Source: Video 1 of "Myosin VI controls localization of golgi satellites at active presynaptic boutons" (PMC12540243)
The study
The authors use cultured rat hippocampal neurons to study Golgi satellites, small simplified Golgi-related organelles described earlier in dendrites. They examine where these organelles are found in the cell and how they behave over time.

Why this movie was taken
It is part of the basic description of Golgi satellites in living, untreated neurons, where axons and dendrites are filmed for comparison. Dissociated neurons (DIV 16-17) express St3gal5-GFP (green), a tagged sialyltransferase that marks Golgi satellites and other Golgi-related compartments, and actin-RFP (red), which outlines the neuron and is enriched in presynaptic boutons and dendritic spines. Single merged panel, live confocal imaging at a stated 4 frames per second for 2 min; the printed clock runs from 00:00 to 01:59. Scale bar 10 µm. The file caption says axons, but the paper's main text and one figure legend disagree on whether Video 1 shows an axon or a dendrite, so the type of neurite is not fully certain.

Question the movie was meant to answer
What do the St3gal5-labelled structures do over two minutes in this type of neurite?

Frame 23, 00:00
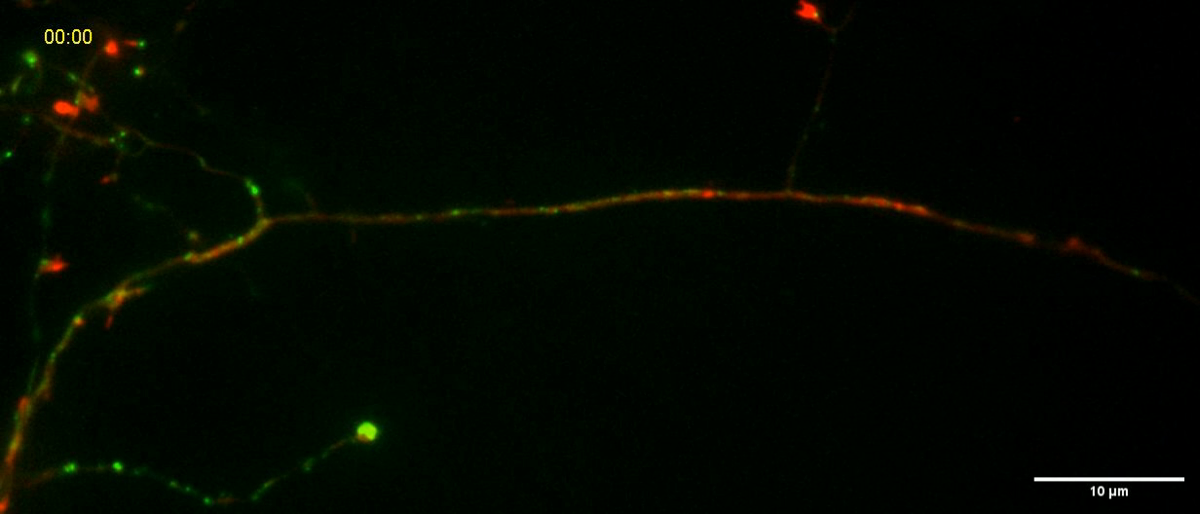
This neuron has distributed its secretory machinery far beyond the soma: St3gal5, which normally resides in Golgi membranes and sialylates lactosylceramide to make the ganglioside GM3, sits in discrete puncta along thin processes. In other work, Golgi satellites in dendrites have been linked to local processing of membrane glycoproteins. Such organelles could be held in place or carried along microtubules by kinesin and dynein, and two minutes of filming should separate parked structures from travelling ones.

At the start, the puncta are spread unevenly. The long neurite holds many small ones over a fainter continuous signal, perhaps enzyme in ER or unresolved carriers. A larger cluster sits in the thin side branch just beyond a branch point, with smaller puncta in the parent shaft nearby. Another fine process is beaded with puncta and ends in a St3gal5-rich bulb, possibly a terminal swelling where membrane accumulates.

Actin-RFP fills the shafts and concentrates in swellings and short protrusions, which could be boutons, spines or filopodia. The thin, sparsely branched processes fit an axon, but do not settle its identity. St3gal5 also marks other Golgi-related compartments, so not every punctum is necessarily a satellite, and one frame cannot show which are mobile.

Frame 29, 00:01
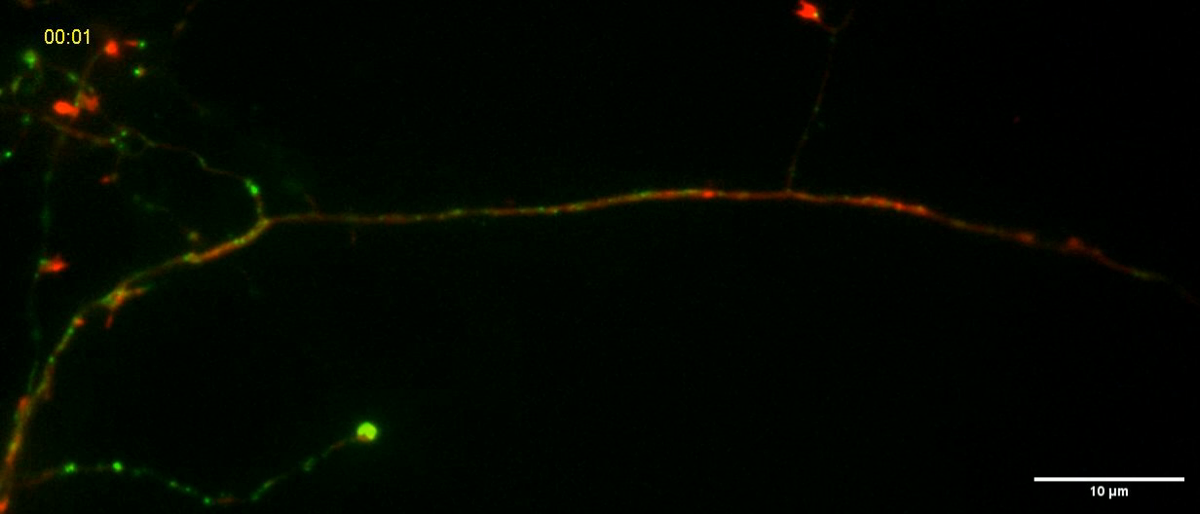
Most of the St3gal5 compartments are staying put over this first second or so, but one has already left its place. The large cluster beyond the branch point, the puncta strung along the beaded process and its terminal bulb all hold their positions, as do the clearer puncta in the middle of the long neurite. They are paused or anchored for now, though a second is too short to call them permanently stationary.

The exception lies in the thicker shaft. The bright punctum that sat on the actin-rich swelling below the forked protrusions slides nearly 1 µm off it, away from the branch point, at about 0.5 µm/s. A faint St3gal5 spot stays behind on the swelling, so the swelling may hold membrane of its own. Such a prompt one-way shift is more like the start of a motor-driven run than diffusion, although one second cannot prove that.

Just before the branch, another compact punctum looks dimmer and drawn out along the shaft, which could be the beginning of movement or overlapping organelles. The actin-rich swellings and protrusions show no clear remodelling.

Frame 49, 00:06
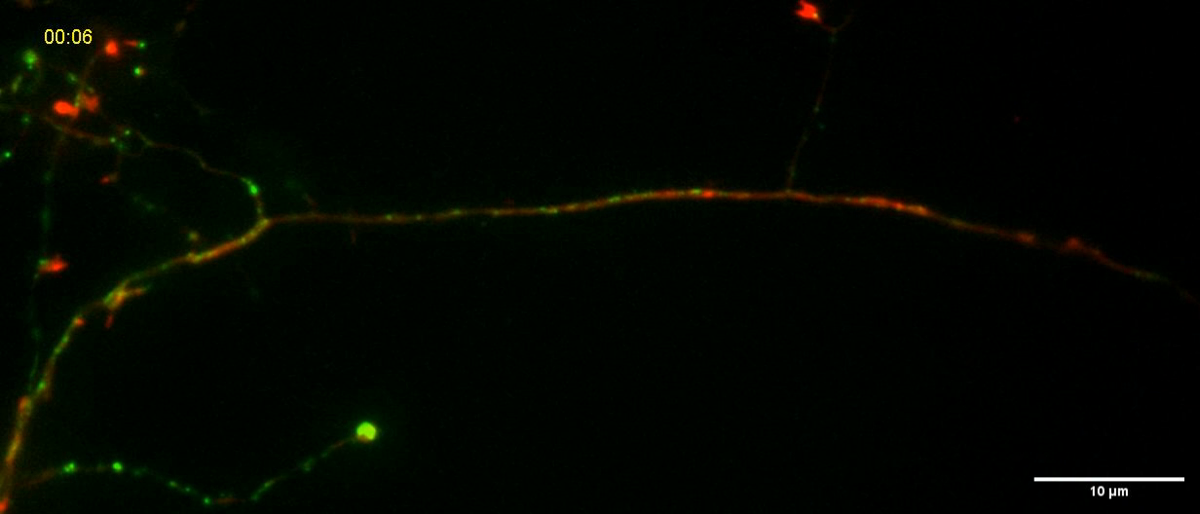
Several St3gal5 carriers are now travelling along the thicker parent shaft, all away from the branch point, while the largest compartments stay parked. The punctum just before the branch covers about 3 µm in uneven steps, slowing midway before moving on, at roughly 0.6 µm/s on average. A fainter one sets out from the end of the actin-rich stretch beyond it at about 0.4 µm/s. Transport with pauses fits this better than diffusion, and it favours moving carriers over a focus artefact for the earlier change there.

Farther along the shaft, the punctum that left the actin-rich swelling stops about 1.5 µm past it from 00:03, while another ahead of it advances about 2 µm. Neighbours in the same shaft therefore run and wait separately. If the thicker end leads to the soma, this travel is inward. In an axon that would implicate dynein; in a dendrite's mixed-polarity microtubules, either motor could do it.

The side-branch cluster, the brightest beads and the terminal bulb hold position, consistent with anchoring or long pauses.

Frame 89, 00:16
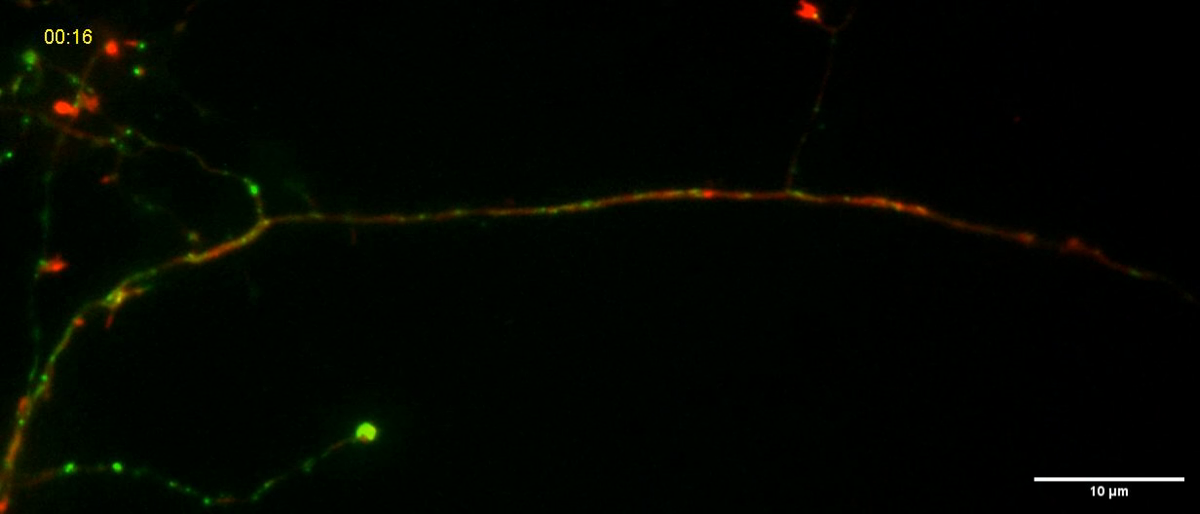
St3gal5 carriers keep moving, but the traffic differs along the neurite. In the thicker shaft, the two carriers below the forked protrusions each advance about 3 µm toward the thicker end, resting on the way: one stops for about 3 s, and the other moves on in short steps. By 00:16 they are the two separate bright puncta in this stretch. St3gal5 also strengthens at the base of the protrusions, where a carrier may have paused.

The long neurite carries cargo both ways. One punctum runs outward for about 6 µm at 0.7 µm/s and meets another coming inward around 00:15–00:16. Nearer the branch, a punctum that had rested since about 00:05 starts inward at about 00:14. Opposite runs on one process fit kinesin-driven and dynein-driven cargo sharing a track, with uniform microtubules in an axon or mixed ones in a dendrite.

The large side-branch cluster stays in place but becomes more compact. The faint punctum farther along that branch was there from the start and shifted outward by about 1 µm around 00:04, so it need not have come from the cluster. The beaded process, its bulb and the actin-rich protrusions remain stable.

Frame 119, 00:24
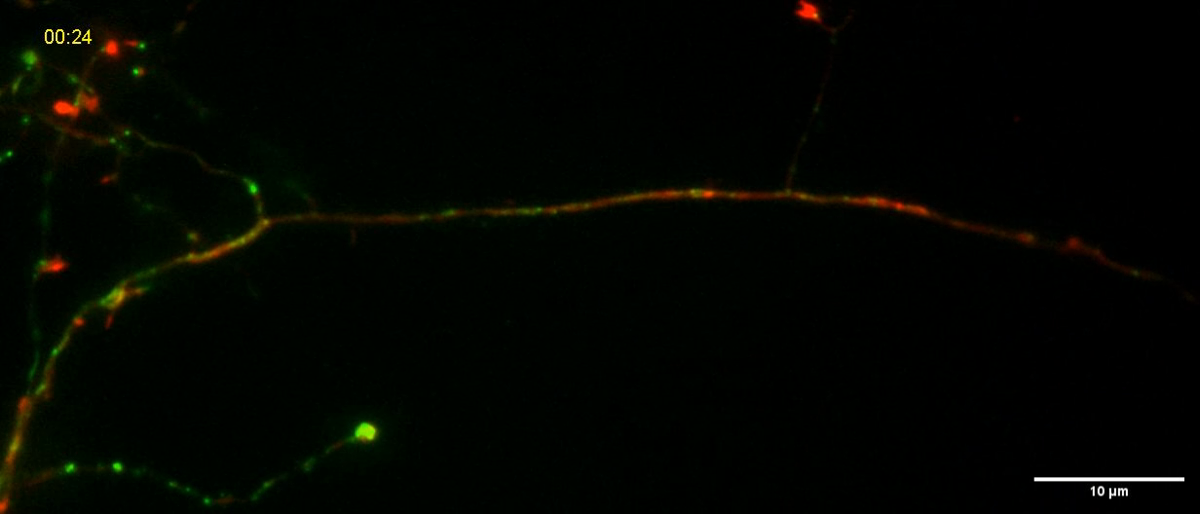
A St3gal5 carrier makes a sustained run through the thicker shaft while its larger neighbours stay parked. The nearer of the two bright puncta low in this shaft covers roughly 2.5 µm at about 0.5 µm/s between 00:16 and 00:21, then fades among the crowded processes; the one ahead creeps on more slowly. At 00:22 a third carrier breaks away from the actin-rich swelling and covers about 2.5 µm in two seconds. Its speed of about 1.2 µm/s and its one-way course fit microtubule motor transport, and its start shows that the swelling releases carriers repeatedly.

In the long neurite, the punctum that had begun moving inward keeps going, about 4 µm closer to the branch at 0.5 µm/s, past several parked puncta. Farther out, another starts outward from about 00:21. This part of the neurite therefore has directed traffic both ways rather than simple jostling.

The large side-branch cluster has lengthened again without leaving its place; a deforming compartment or several jostling within the cluster would fit. St3gal5 persists at the base of the forked protrusions. The beaded process and its terminal bulb remain fixed.

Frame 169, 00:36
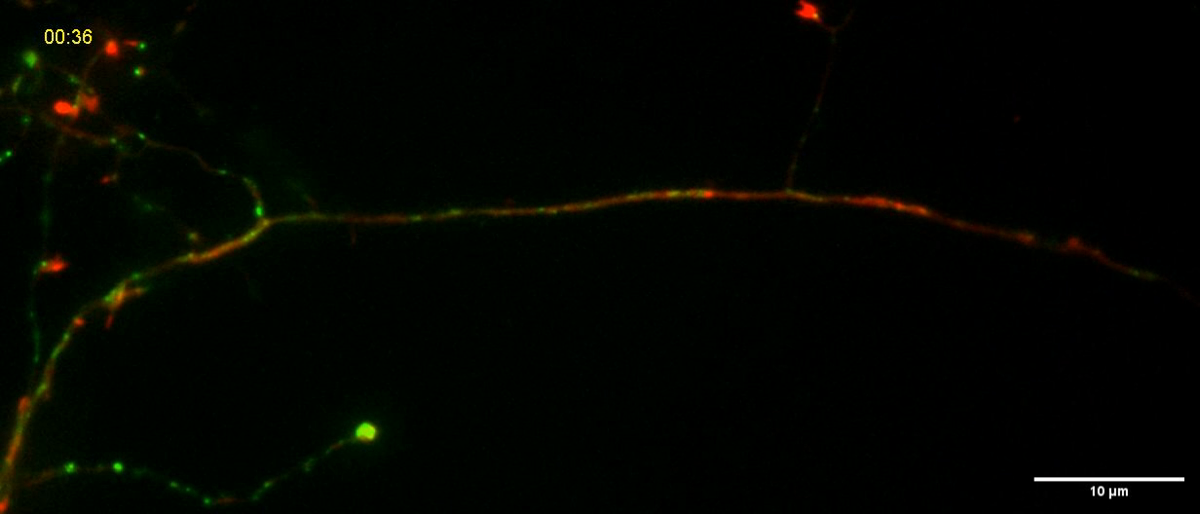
The side-branch cluster, parked until now, breaks up, and its St3gal5 compartments leave in opposite directions. It first stretches with little displacement, then by 00:32 resolves into two puncta. The smaller one moves roughly 1.3 µm farther along the branch by 00:36. The brighter one creeps toward the junction, then covers about 0.8 µm between 00:34 and 00:36. A faint remnant stays at the old site. This supports the idea of several jostling carriers that were paused, not permanently anchored, although fission of one organelle remains possible. Opposing motors could pull them apart.

Meanwhile the inward carrier in the long neurite makes the longest run so far, about 8 µm at 0.65 µm/s, passing parked puncta without stopping for long. Such sustained travel strongly supports microtubule transport.

In the thicker shaft, the carrier released from the actin-rich swelling travels another 5–6 µm toward the thicker end, resting briefly on the way. A punctum parked between the branch and the forked protrusions sets off slowly in the same direction from about 00:33. The beaded process and terminal bulb remain fixed.

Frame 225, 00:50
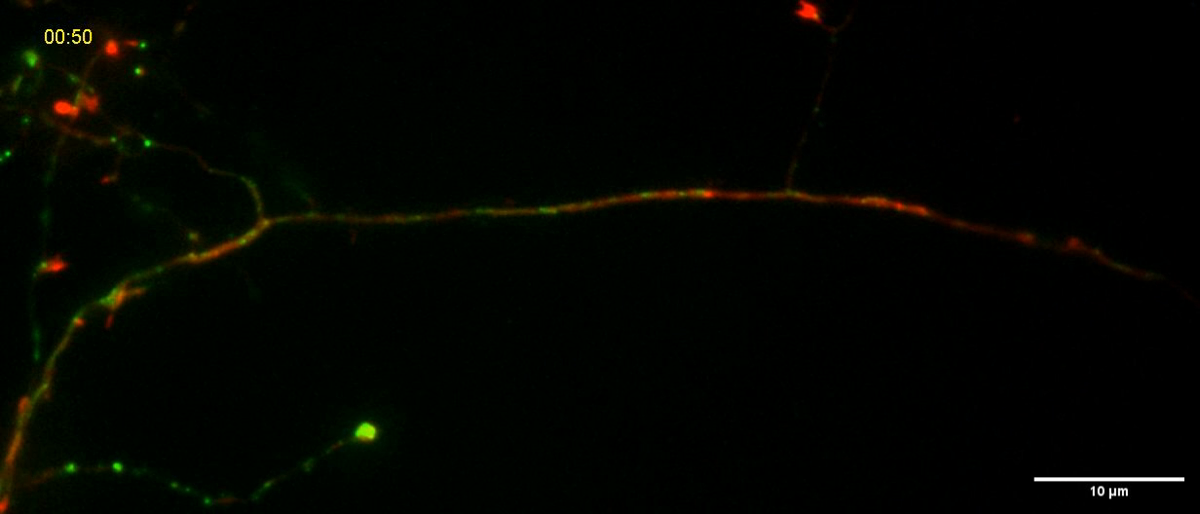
The two St3gal5 carriers that separated in the side branch now make longer runs in opposite directions, so the cluster's breakup was a real departure. The brighter one reaches the branch point by about 00:37, waits a second or two, then enters the thicker shaft rather than the long neurite. It covers about 5 µm at 0.75 µm/s, stops briefly where the actin-rich stretch ends at about 00:46, and continues as a dimmer punctum to about 8 µm from the branch by 00:50. Such persistent travel through a branch strongly supports microtubule motors.

The smaller carrier can be followed outward for about 5 µm at roughly 0.5 µm/s, dimming as it goes, until about 00:48. An established punctum near the crossing of the fine processes shifts about 0.5 µm to meet it, and the two become one bright spot. They have met; whether they fused cannot be told.

St3gal5 at the base of the forked protrusions brightens around 00:46–00:48 because the slow carrier upstream arrives there. In the long neurite, the inward runner slows and fades about 5 µm short of the branch, and near the far end a faint punctum moves inward until 00:46, with another setting out outward from the same place at 00:49. The beaded process and terminal bulb stay parked.

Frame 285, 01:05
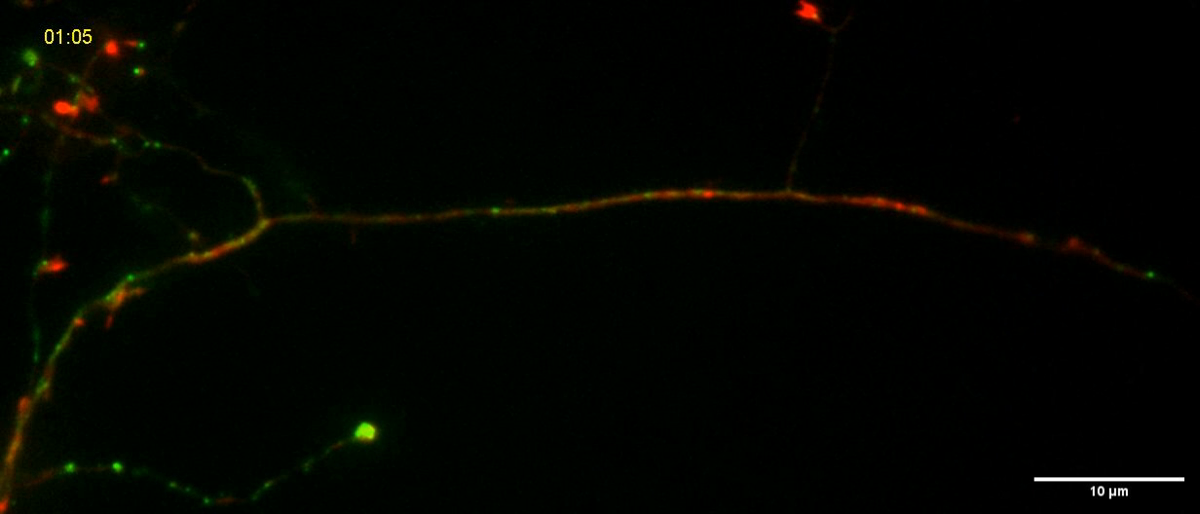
St3gal5 carriers continue to move toward the thicker shaft's far end, and one now arrives from the far end of the long neurite. That bright punctum comes into view by 01:00 and moves about 2.5 µm toward the branch point in some 4 s, then stalls from 01:04. It probably travelled in from beyond the field or focal plane. In an axon with its soma at the thicker end, this would be dynein-driven retrograde transport.

In the thicker shaft, the side-branch carrier moves on about 1.5 µm with a short stop, then rests beside the forked protrusions for the last 10 s. Just ahead, a carrier leaves the base of the protrusions at about 00:51 and reaches the actin-rich swelling by 00:55. A bright punctum, probably the same one, departs from there a second later and creeps on another 2 µm. Nearby carriers thus switch between running and pausing independently.

Where the fine processes cross, the bright spot elongates and resolves into two about 0.6 µm apart at 01:03. Two puncta had met there 15 s earlier, so neighbours coming apart is more likely than one organelle dividing. The beaded process and terminal bulb stay parked.

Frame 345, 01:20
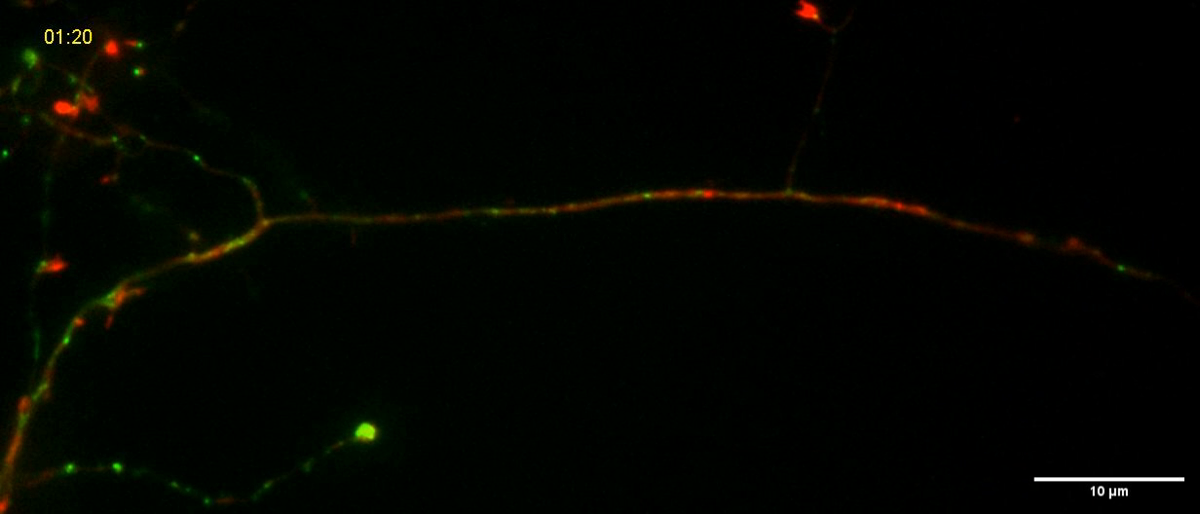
St3gal5 carriers run toward the thicker shaft, each on its own schedule. The carrier that came from the side branch restarts beside the forked protrusions, reaching their base by 01:08 at about 0.7 µm/s. It slows there for about 2 s, crawls past, crosses the actin-rich swelling at about 01:16 and by 01:20 has gone over 6 µm in all. The protrusion base slows carriers without necessarily capturing them; local actin or docking sites might contribute. The carrier ahead of it advances about 3.5 µm and stalls in its turn from 01:16.

Of the pair where the fine processes cross, one stays behind while the other travels about 2.7 µm back toward the branch point and stops by 01:18. It brightens sharply there as a fainter punctum coming the other way, outward from near the branch, reaches the same place, so part of the brightening is probably a second meeting of carriers. If the returning carrier is the one that earlier moved outward, it has reversed, as cargo bound to both kinesin and dynein can.

At the far end of the long neurite, the inward carrier stalls until about 01:16, creeps, then covers 1.4 µm after 01:18. The beaded process and terminal bulb remain parked.

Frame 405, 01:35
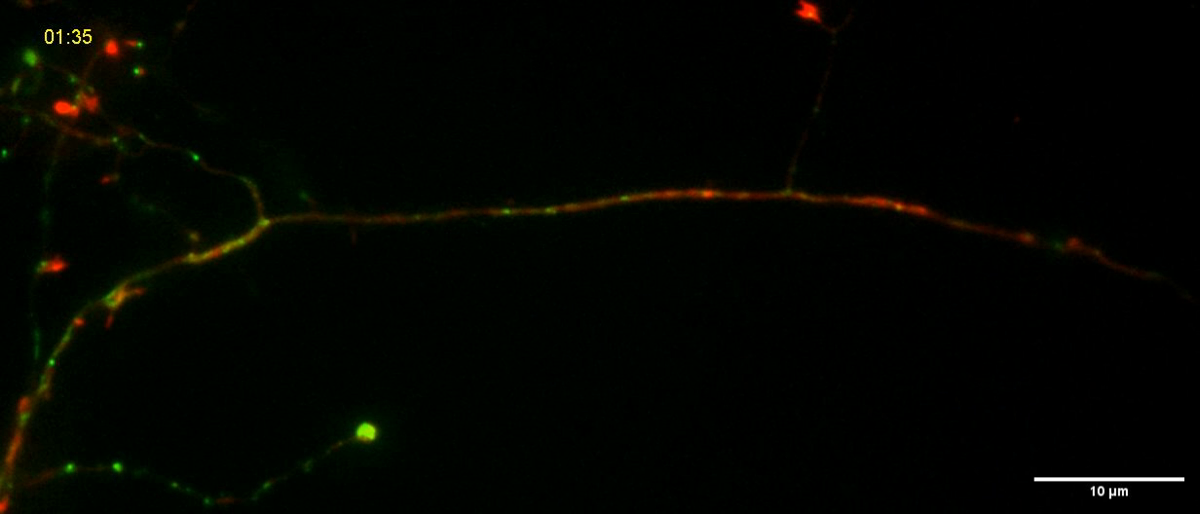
St3gal5 carriers show that running and pausing are local, separately controlled states. The carrier from the side branch covers about 1 µm by 01:24, then parks roughly 3 µm past the actin-rich swelling, on shaft with no obvious swelling. The one ahead of it leaves its pause and runs about 6 µm toward the thicker end before fading. The punctum stopped in the side branch stays parked throughout, about 7 µm from the junction.

In the long neurite, the far-end carrier runs about 2 µm by 01:23 at roughly 0.8 µm/s, then dims beside an actin-rich swelling; a diffuse patch about 2 µm farther inward from 01:30 is probably the same carrier, out of focus. A different carrier ahead of it starts inward at 01:30 and covers about 6 µm by 01:35 at 0.9 µm/s, one of the fastest sustained runs yet. Nearer the branch, another moves inward about 5 µm from 01:22, with a rest, and reaches the junction by 01:36.

Midway along that neurite, one punctum creeps outward by about 0.8 µm after 01:28. Changing motor engagement or docking could explain these switches. The beaded process and terminal bulb remain fixed.

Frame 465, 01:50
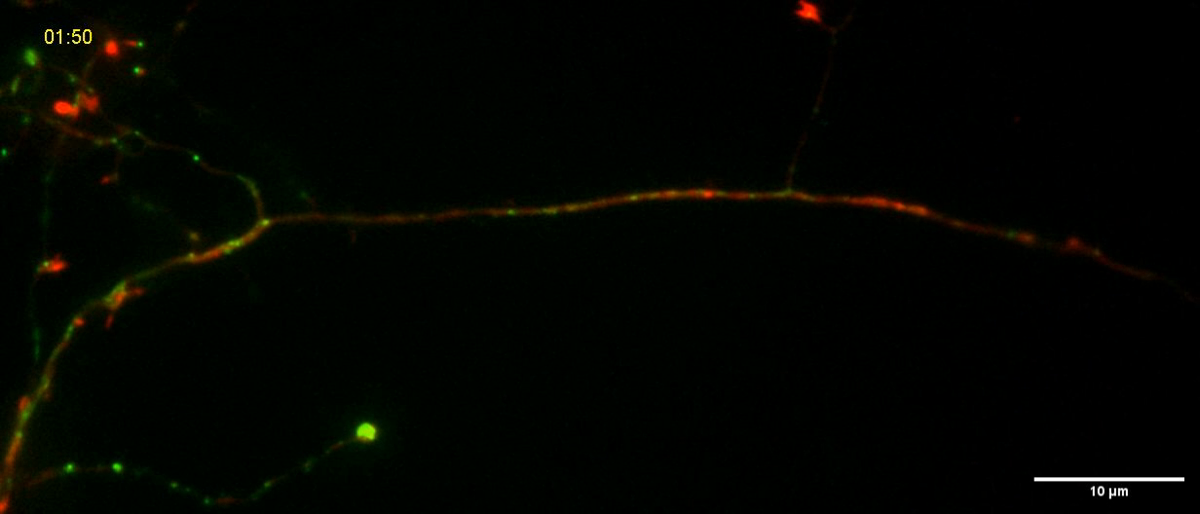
The parked carrier in the thicker shaft resumes its run, so its stop was a pause rather than capture. It barely moves until 01:37, advances about 2 µm by 01:43, rests for about a second, then covers 3.5 µm by 01:47 at about 1 µm/s and rests again nearer the thicker end. This stepwise restart could reflect changing motor engagement or release from a dock. The carrier has now passed from the side branch through the junction and more than 20 µm down the shaft.

In the long neurite, the fast inward carrier keeps going for about 10 µm, crossing an actin-rich stretch at 0.9 µm/s, stopping for less than 3 s around 01:43, passing the base of the fine branch without entering it, and coming to rest at about 01:50. Behind it, the diffuse St3gal5 patch moves about 3 µm inward, mostly after 01:40, and sharpens as it passes the next actin-rich swelling, which strengthens the reading that it is the earlier far-end carrier.

The junction punctum has become brighter and stays so, suggesting that the newly arrived carrier stopped there. The side-branch carrier, beaded process and terminal bulb remain parked.

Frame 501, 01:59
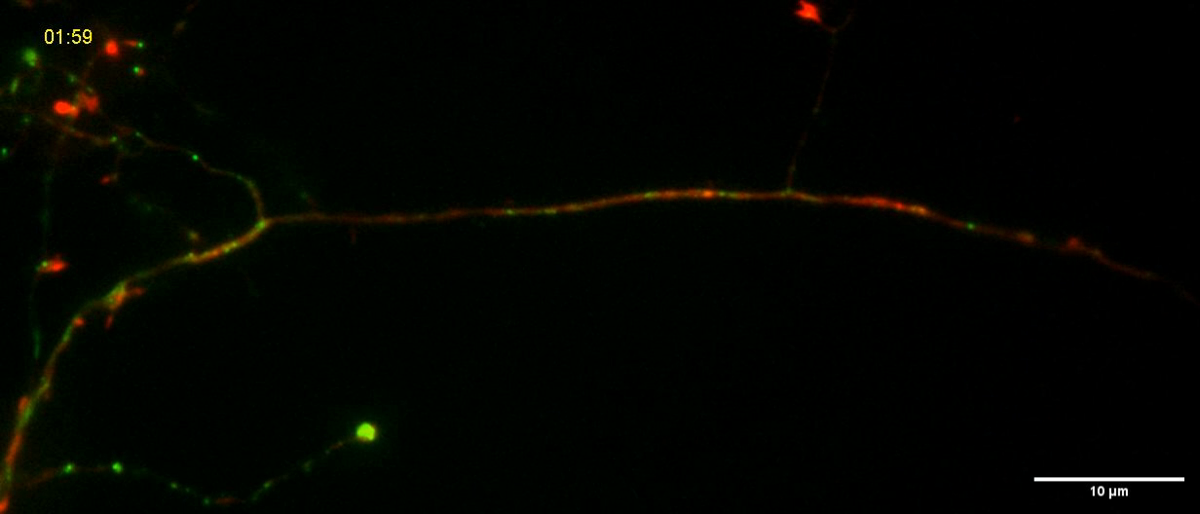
The far-end St3gal5 carrier makes another inward run of almost 3 µm. It starts slowly, covers roughly half that distance between 01:55 and 01:56 at close to 1 µm/s, then continues more slowly as a sharp punctum. Its restart beyond the actin-rich swelling shows that the swelling slowed it at most. Farther in, the fast carrier of the last half minute waits at its new stop for several seconds, then creeps about 1 µm inward at the end. Bursts like these fit microtubule motors, probably dynein if this is an axon with its soma at the thicker end.

Near the branch point, bunched puncta briefly form one compact spot around 01:52, then spread apart, so this was more likely transient crowding than lasting fusion. The junction punctum hardly moves. In the thicker shaft, the carrier from the side branch shifts less than 1 µm, then probably moves on as a faint punctum. The side-branch punctum, beaded process and terminal bulb remain parked.

Over two minutes, a large share of St3gal5 compartments wait while others run intermittently. Travel in the thicker shaft is mostly toward its thick end, but along most of the long neurite it goes both ways. Inward traffic with opposite runs suits an axon but cannot identify one without knowing where the soma lies or how the microtubules are oriented.

